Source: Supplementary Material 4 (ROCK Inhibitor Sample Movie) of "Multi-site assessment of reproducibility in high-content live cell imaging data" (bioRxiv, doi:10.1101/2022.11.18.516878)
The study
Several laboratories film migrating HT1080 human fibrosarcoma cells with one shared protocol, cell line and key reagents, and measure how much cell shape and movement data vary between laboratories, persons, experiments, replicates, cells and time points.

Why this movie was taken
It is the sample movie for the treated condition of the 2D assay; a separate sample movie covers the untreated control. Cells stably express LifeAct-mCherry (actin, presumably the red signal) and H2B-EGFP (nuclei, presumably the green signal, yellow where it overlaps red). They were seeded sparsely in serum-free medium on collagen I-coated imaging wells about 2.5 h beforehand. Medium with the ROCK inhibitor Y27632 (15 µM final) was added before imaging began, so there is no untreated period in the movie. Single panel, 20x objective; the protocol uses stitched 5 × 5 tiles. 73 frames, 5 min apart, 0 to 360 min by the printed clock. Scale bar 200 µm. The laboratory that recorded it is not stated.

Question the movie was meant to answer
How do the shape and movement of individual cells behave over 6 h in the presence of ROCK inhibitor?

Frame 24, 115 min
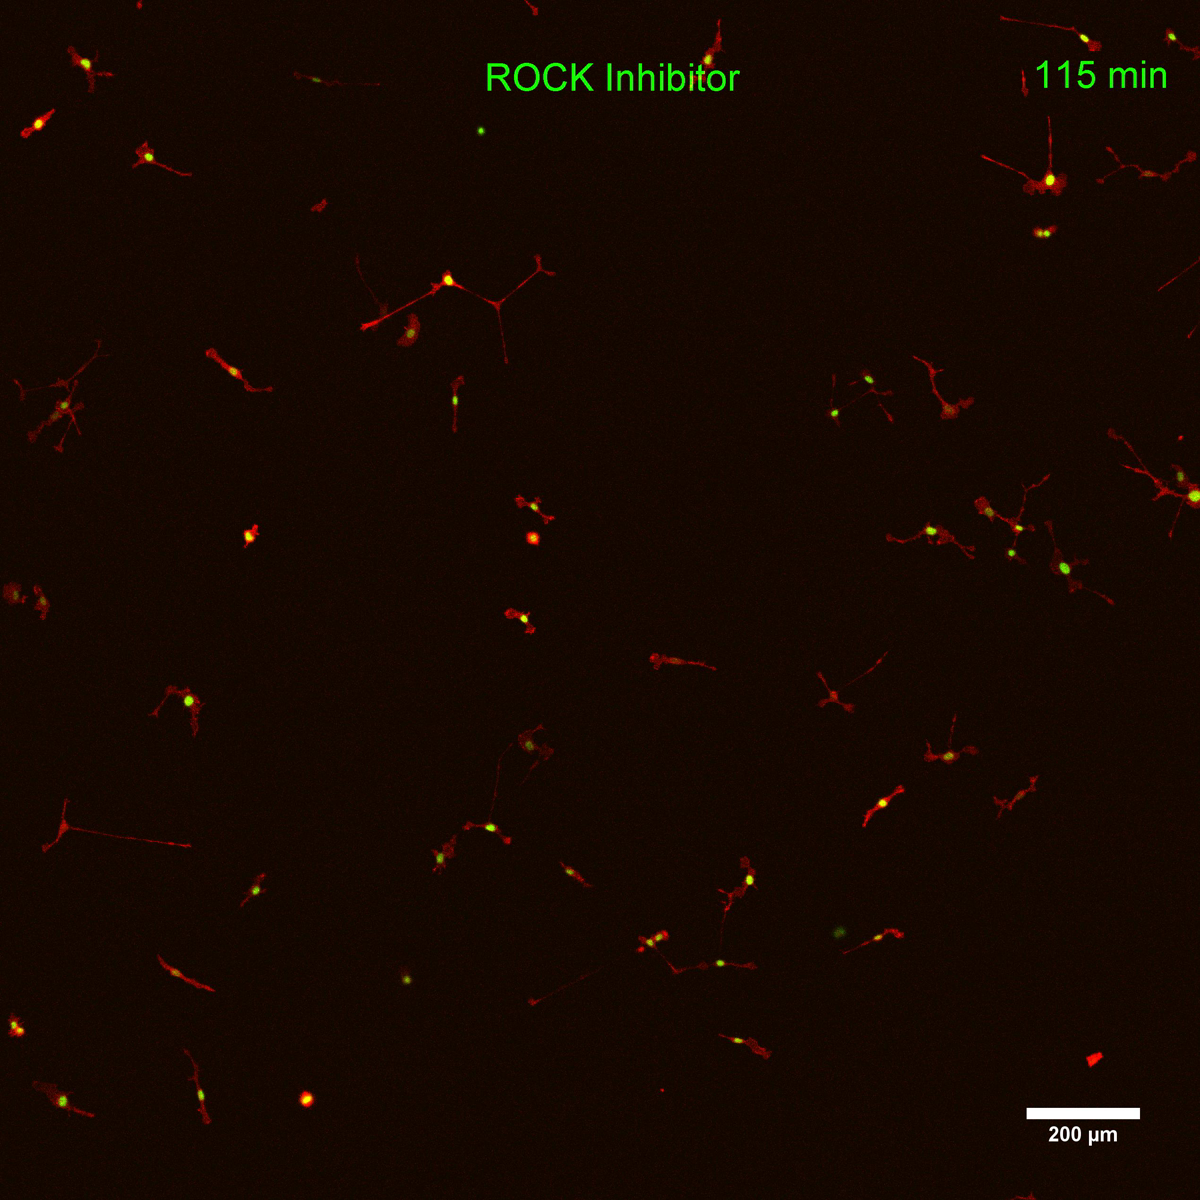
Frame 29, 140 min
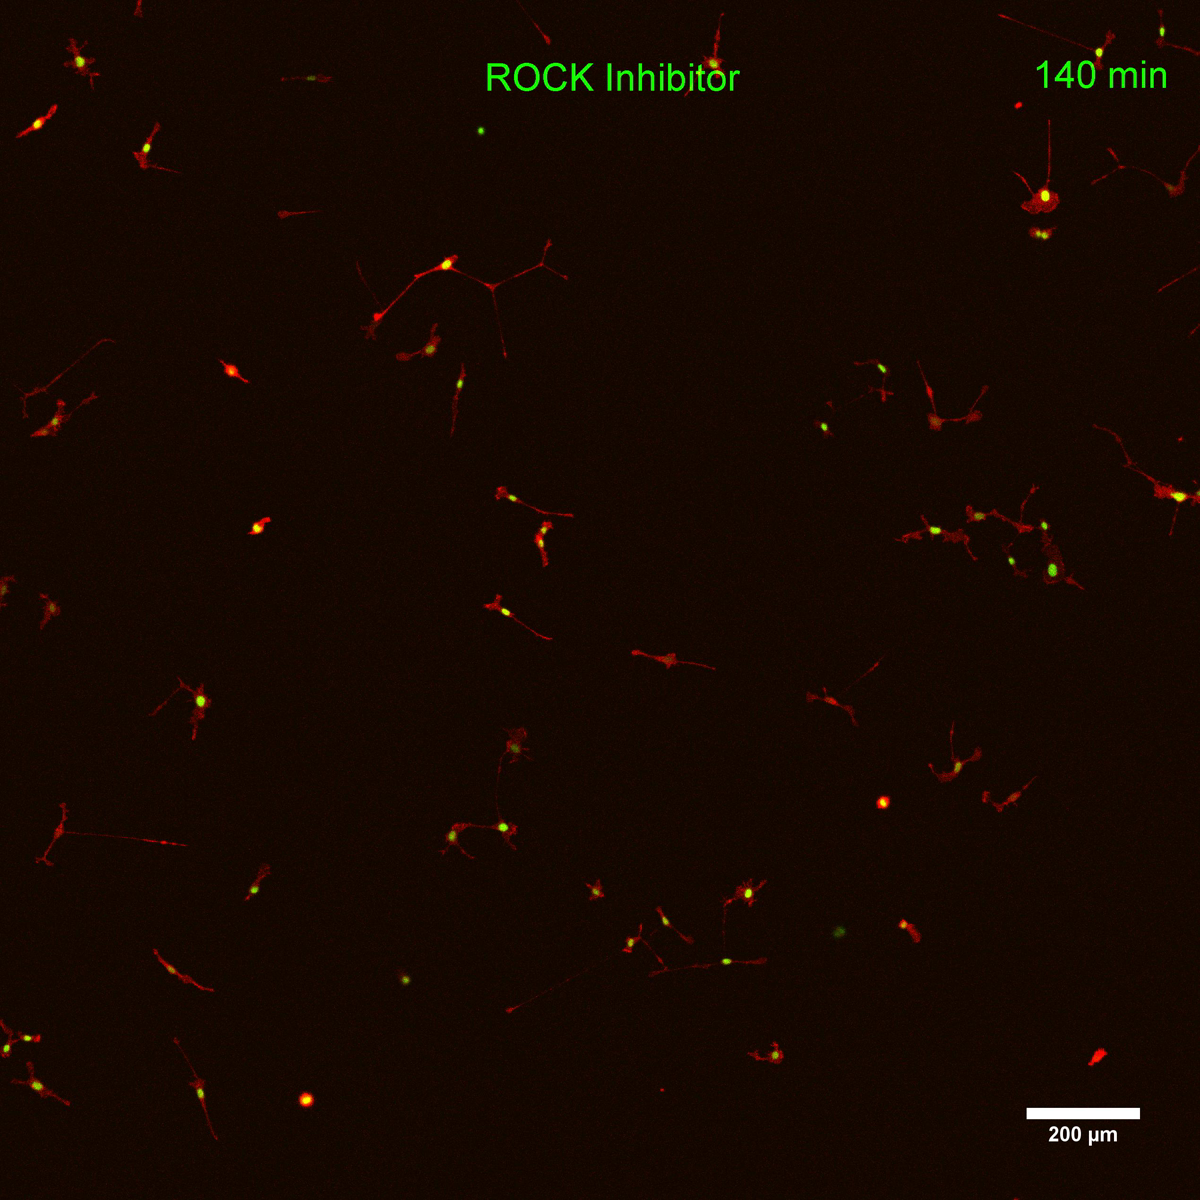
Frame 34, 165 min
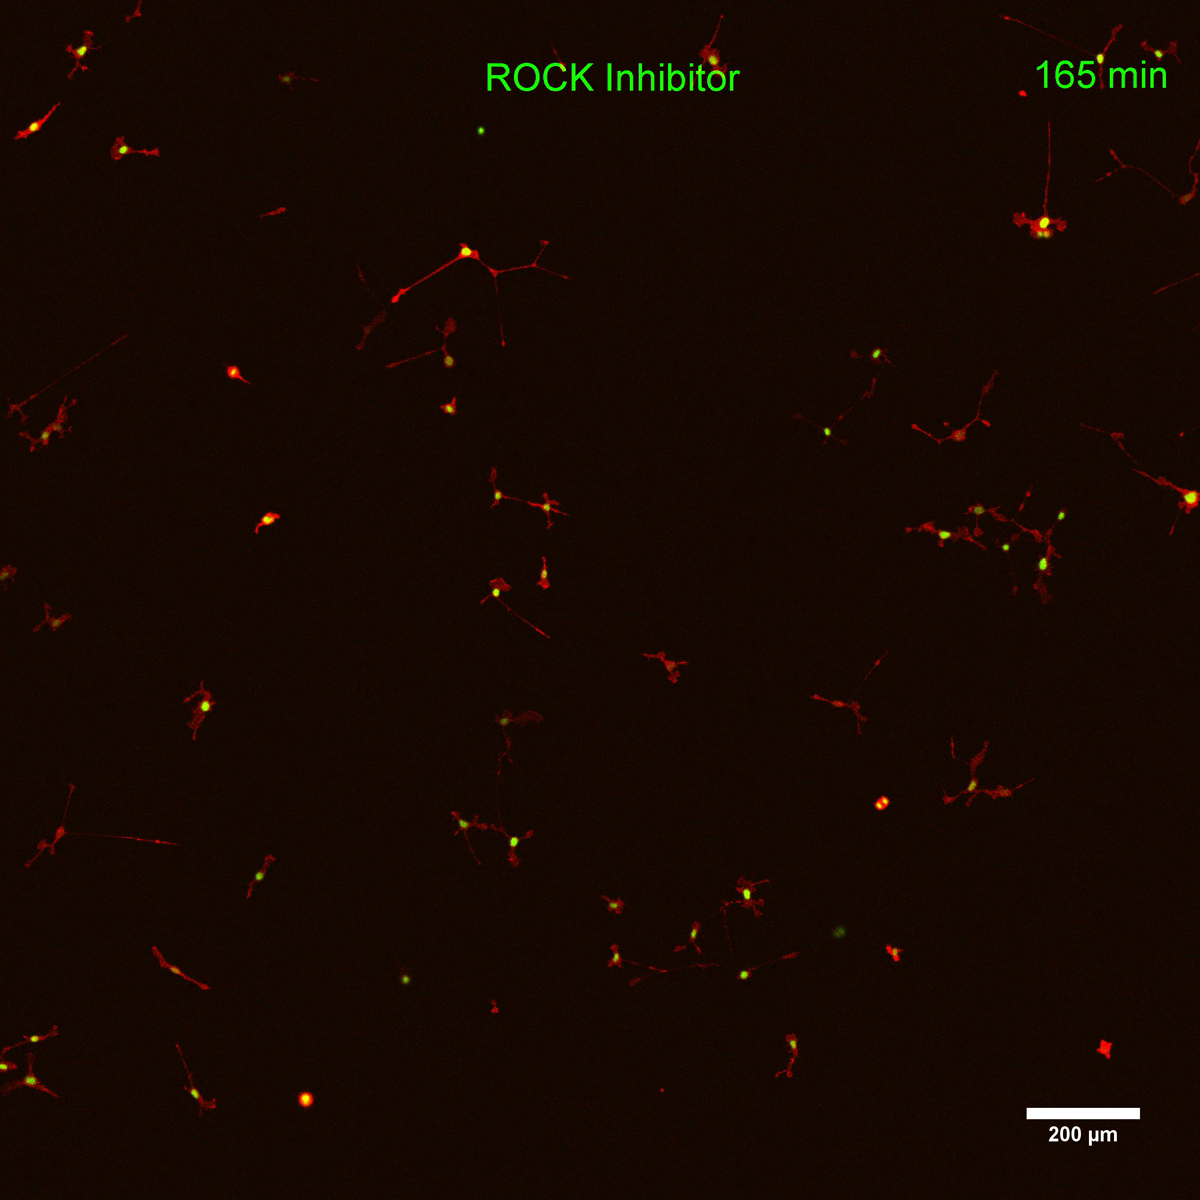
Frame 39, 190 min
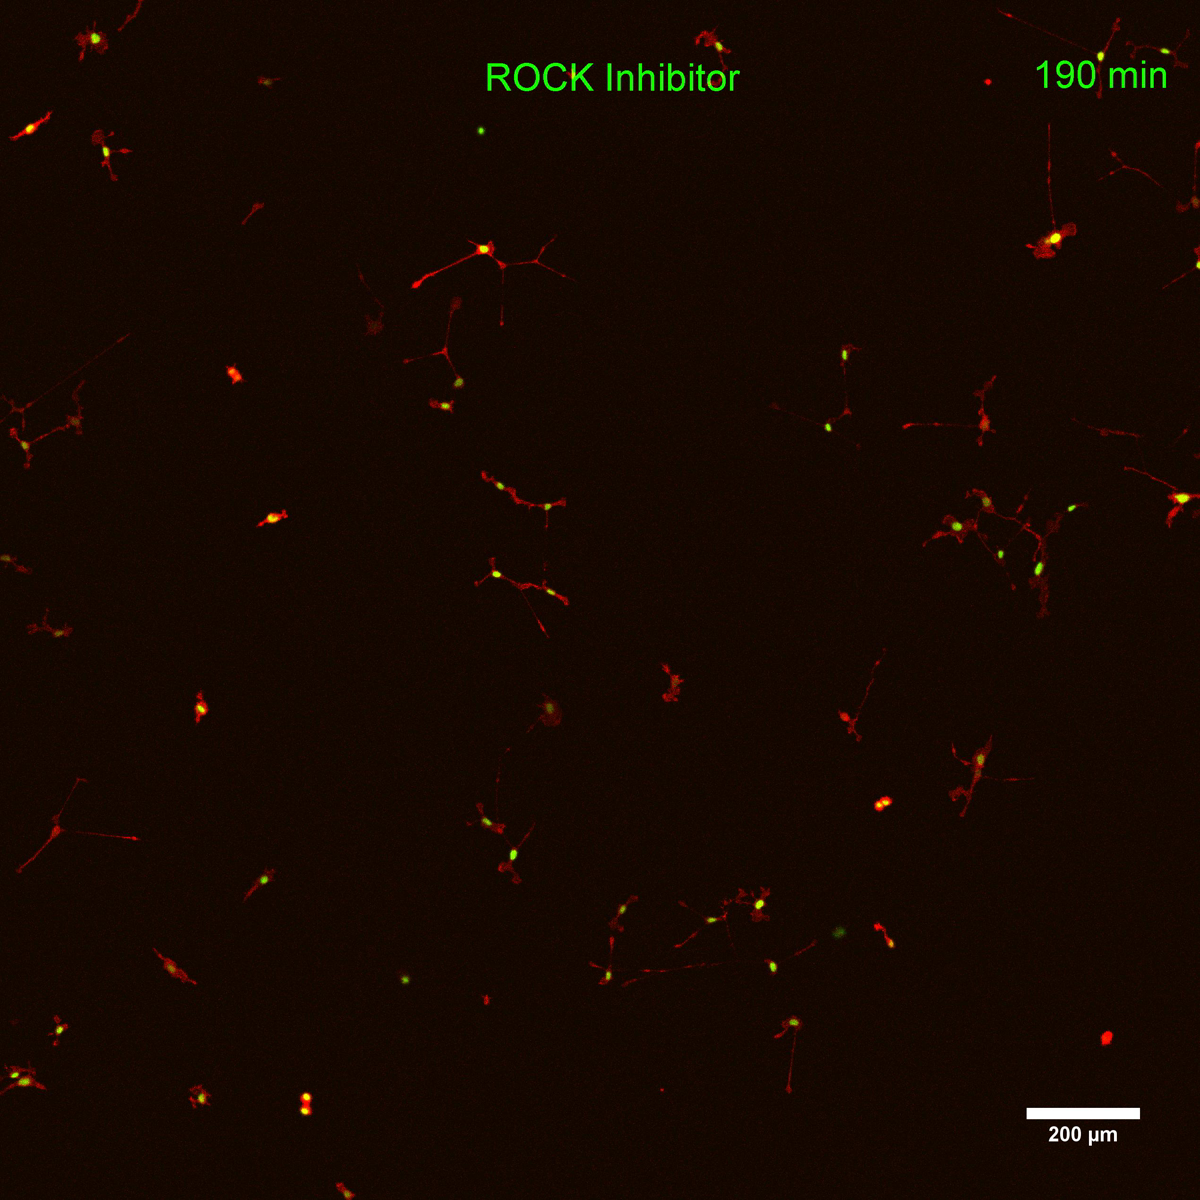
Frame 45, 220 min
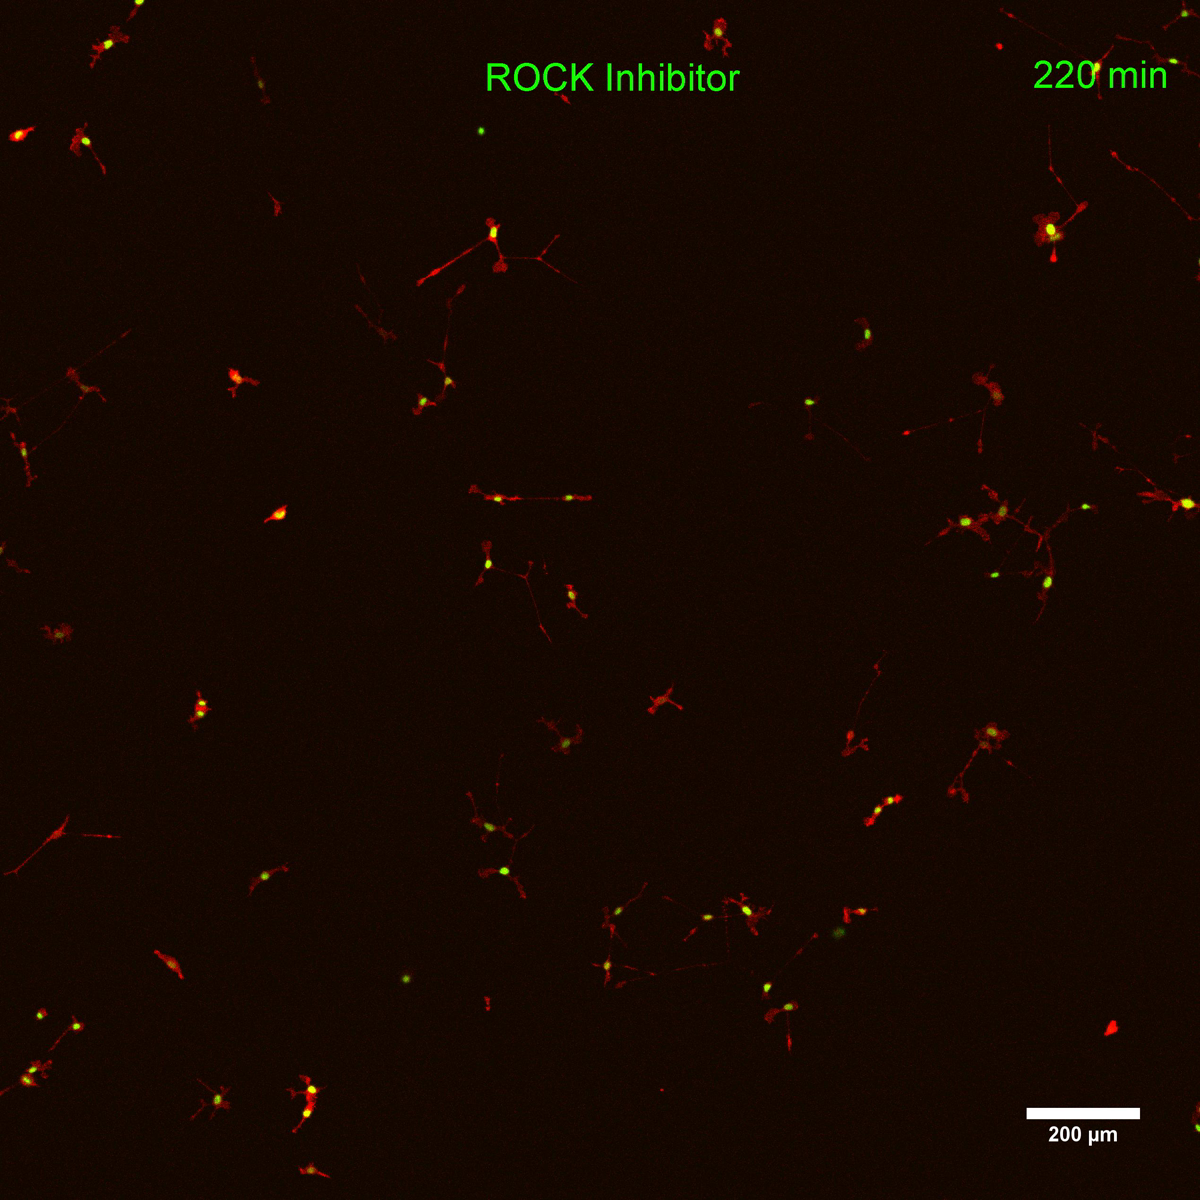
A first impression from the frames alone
A nucleus-free tail tip travels, reverses, turns, stops, then collapses to a dot about 200 min after detachment. Seen: the piece breaks off at about 100-110 min and shows LifeAct but no H2B. It alternates between compact and elongated with a thin tail. I estimate it moves roughly 120-130 µm away from its parent by about 185 min, returns roughly 40-45 µm by 215 min, then turns about 90 degrees and moves about 50 µm by 265 min. It holds still, then between 305 and 315 min shrinks to a small bright dot that persists to 360 min. The outward leg is faster than the reported median nuclear movement of about 22 µm per 30 min. Established: cell fragments can crawl without a nucleus. Inference: the piece keeps a self-polarising actin system, reverses without a nucleus, and has a finite lifetime, perhaps set by ATP, protein turnover or membrane failure. The notes describe its early crawling but not the reversal or the collapse.

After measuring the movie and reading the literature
Severed cell tail crawls, reverses, then rounds up
In a tumour-cell culture given a ROCK inhibitor, one torn-off piece of cell with no detectable nucleus crawled for about two and a half hours, reversed, turned, stopped, and then rounded into a small ball about 205 minutes after it broke free.

What is untested comes first: no fragment here was given a viability, ATP, membrane or DNA dye, or an actin or myosin inhibitor, so the causes of crawling and of rounding are inferred. The full behaviour was seen in 1 of 5 treated fragments followed.

Cells that cannot pull in their tails stretch them until they break. In this ROCK-inhibitor movie one tip breaks free at 100-105 min and then behaves like a tiny cell. It travels 136 µm net in 75 min, returns 50 µm, turns by about 110°, covers another 60 µm and pauses, alternating between a compact patch and a stretched form up to 85 µm long. It rounds up between 305 and 315 min and stays so for the last 45 min.

The observation holds. A ring test that detects the tail while attached finds only background afterwards. A nuclear test that finds the dim nucleus of the weak cell next door finds none here. A static spot rules out drift. That weak cell and a brighter one overlap before the break, so the donor is uncertain. Its speed is twice the median of nuclei in the field but within their range.

The interpretation holds in part. Independent crawling of this piece is well supported. A built-in lifetime is not. Of four other pieces, all changed shape after release, and one moved 57 µm from its start; the rest moved less, partly perhaps by recoil. Two small ones became compact within about 20-60 min, and one of these stretched out again before compacting, so rounding can be temporary. Red signal largely survived the first piece's rounding, which argues against leakage but not against energy failure or contraction.

The control movie's one clear severed tail became a ball within about 10 min and did not re-extend. This fits the idea that ROCK-driven contraction rounds up cut pieces. Against it, it is one event, smaller than the main fragment, and small treated pieces also compact early. It remains a lead.

The source paper does not report fragments in the text searched, any of its three figures, or the supplements searched. Crawling without a nucleus is long established in keratocyte fragments and neutrophil cytoplasts, and long tails after Y-27632 are known. What is left is one detailed life history of a torn tumour-cell tail under ROCK inhibition. Older work on fibroblast and glioma microplasts, recalled but not opened, may already cover it.

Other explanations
1) Hidden dim nucleus: about 0.03; peak green 2.0 against 9.1 for a dim nucleus.
2) Invisible tether: about 0.02; the ring test is at background, and the legs point in different directions.
3) Drift: below 0.01; other objects do not follow.
4) Elastic recoil: contributes to the two centroid jumps of about 20 µm at frames 36 and 43, but cannot give a 136 µm net excursion. It could explain much of the displacement of F4-F6.
5) Focus or display artefact for the collapse: about 0.05; it persists 45 min with neighbours sharp.
6) Cause of F1's rounding, none tested: energy failure or non-lytic death about 0.45; contraction or adhesion loss, possibly reversible as in F5, about 0.45; lysis with leakage about 0.1, since most red signal stays.

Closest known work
Nearest opened: PMC5206284, a model paper summarising Verkhovsky et al. 1999. Staurosporine-produced keratocyte fragments lacking cell body and microtubules are either round and stationary or crawl, "until it runs out of energy". Same: nucleus-free crawling, moving and still states. Left as new: one detailed history, with reversal, turn, arrest and rounding, of a naturally torn tail tip from a human tumour cell under ROCK inhibition.

PMC13419584 (opened): nucleus-free neutrophil cytoplasts move faster and more persistently than nucleated cells; cites motile cytokineplasts. Differs: cell type and origin.

PMC4848558 (opened): Y-27632 gives monocytes elongated trailing ends. Same: tail defect. Differs: no severed pieces in the passages read.

PMC4552846 (abstract only): anucleate Dictyostelium fragments bleb.
PMC7500557, PMC12341899 (abstracts only): enucleated cells keep polarity or migration.

Recalled, not opened, leads only: Albrecht-Buehler 1980 on human fibroblast microplasts; Yount 2007 on glioma microplasts; Headley 2016 on tumour cytoplasts. The first two may cover most of this.

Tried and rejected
- Drift check on overlay text and scale bar is void; replaced in a check.
- Automatic counts (49 treated against 2 control tracks of 12 frames or more) are not used as fragment counts: they include tethered tails split by the threshold and weakly labelled cells. A control search with a lower size cut gave only short tracks, apart from one long-lived object with no detectable H2B but cell-sized (about 970 µm², 69 frames, maximum displacement 18 µm) and the severed ball; the short tracks were not viewed one by one.
- The supposed fragment F3 is a weakly labelled cell with a dim nucleus, and it overlaps a brighter cell before F1 breaks away, so F1's donor is uncertain.
- The control ball has higher peak green (median 5.0, maximum 9.0) than F1 (2.1). It was seen to tear from a tail tip while the nucleus stayed in the cell; bleed-through or channel scaling is likely but not proven.
- F2's first track failed from a wrong seed; redone in checks. A check returned nothing; rerun as checks.
- A fixed lifetime and "rounding only with ROCK active" are rejected: F1, F5 and F6 all round up under the inhibitor.

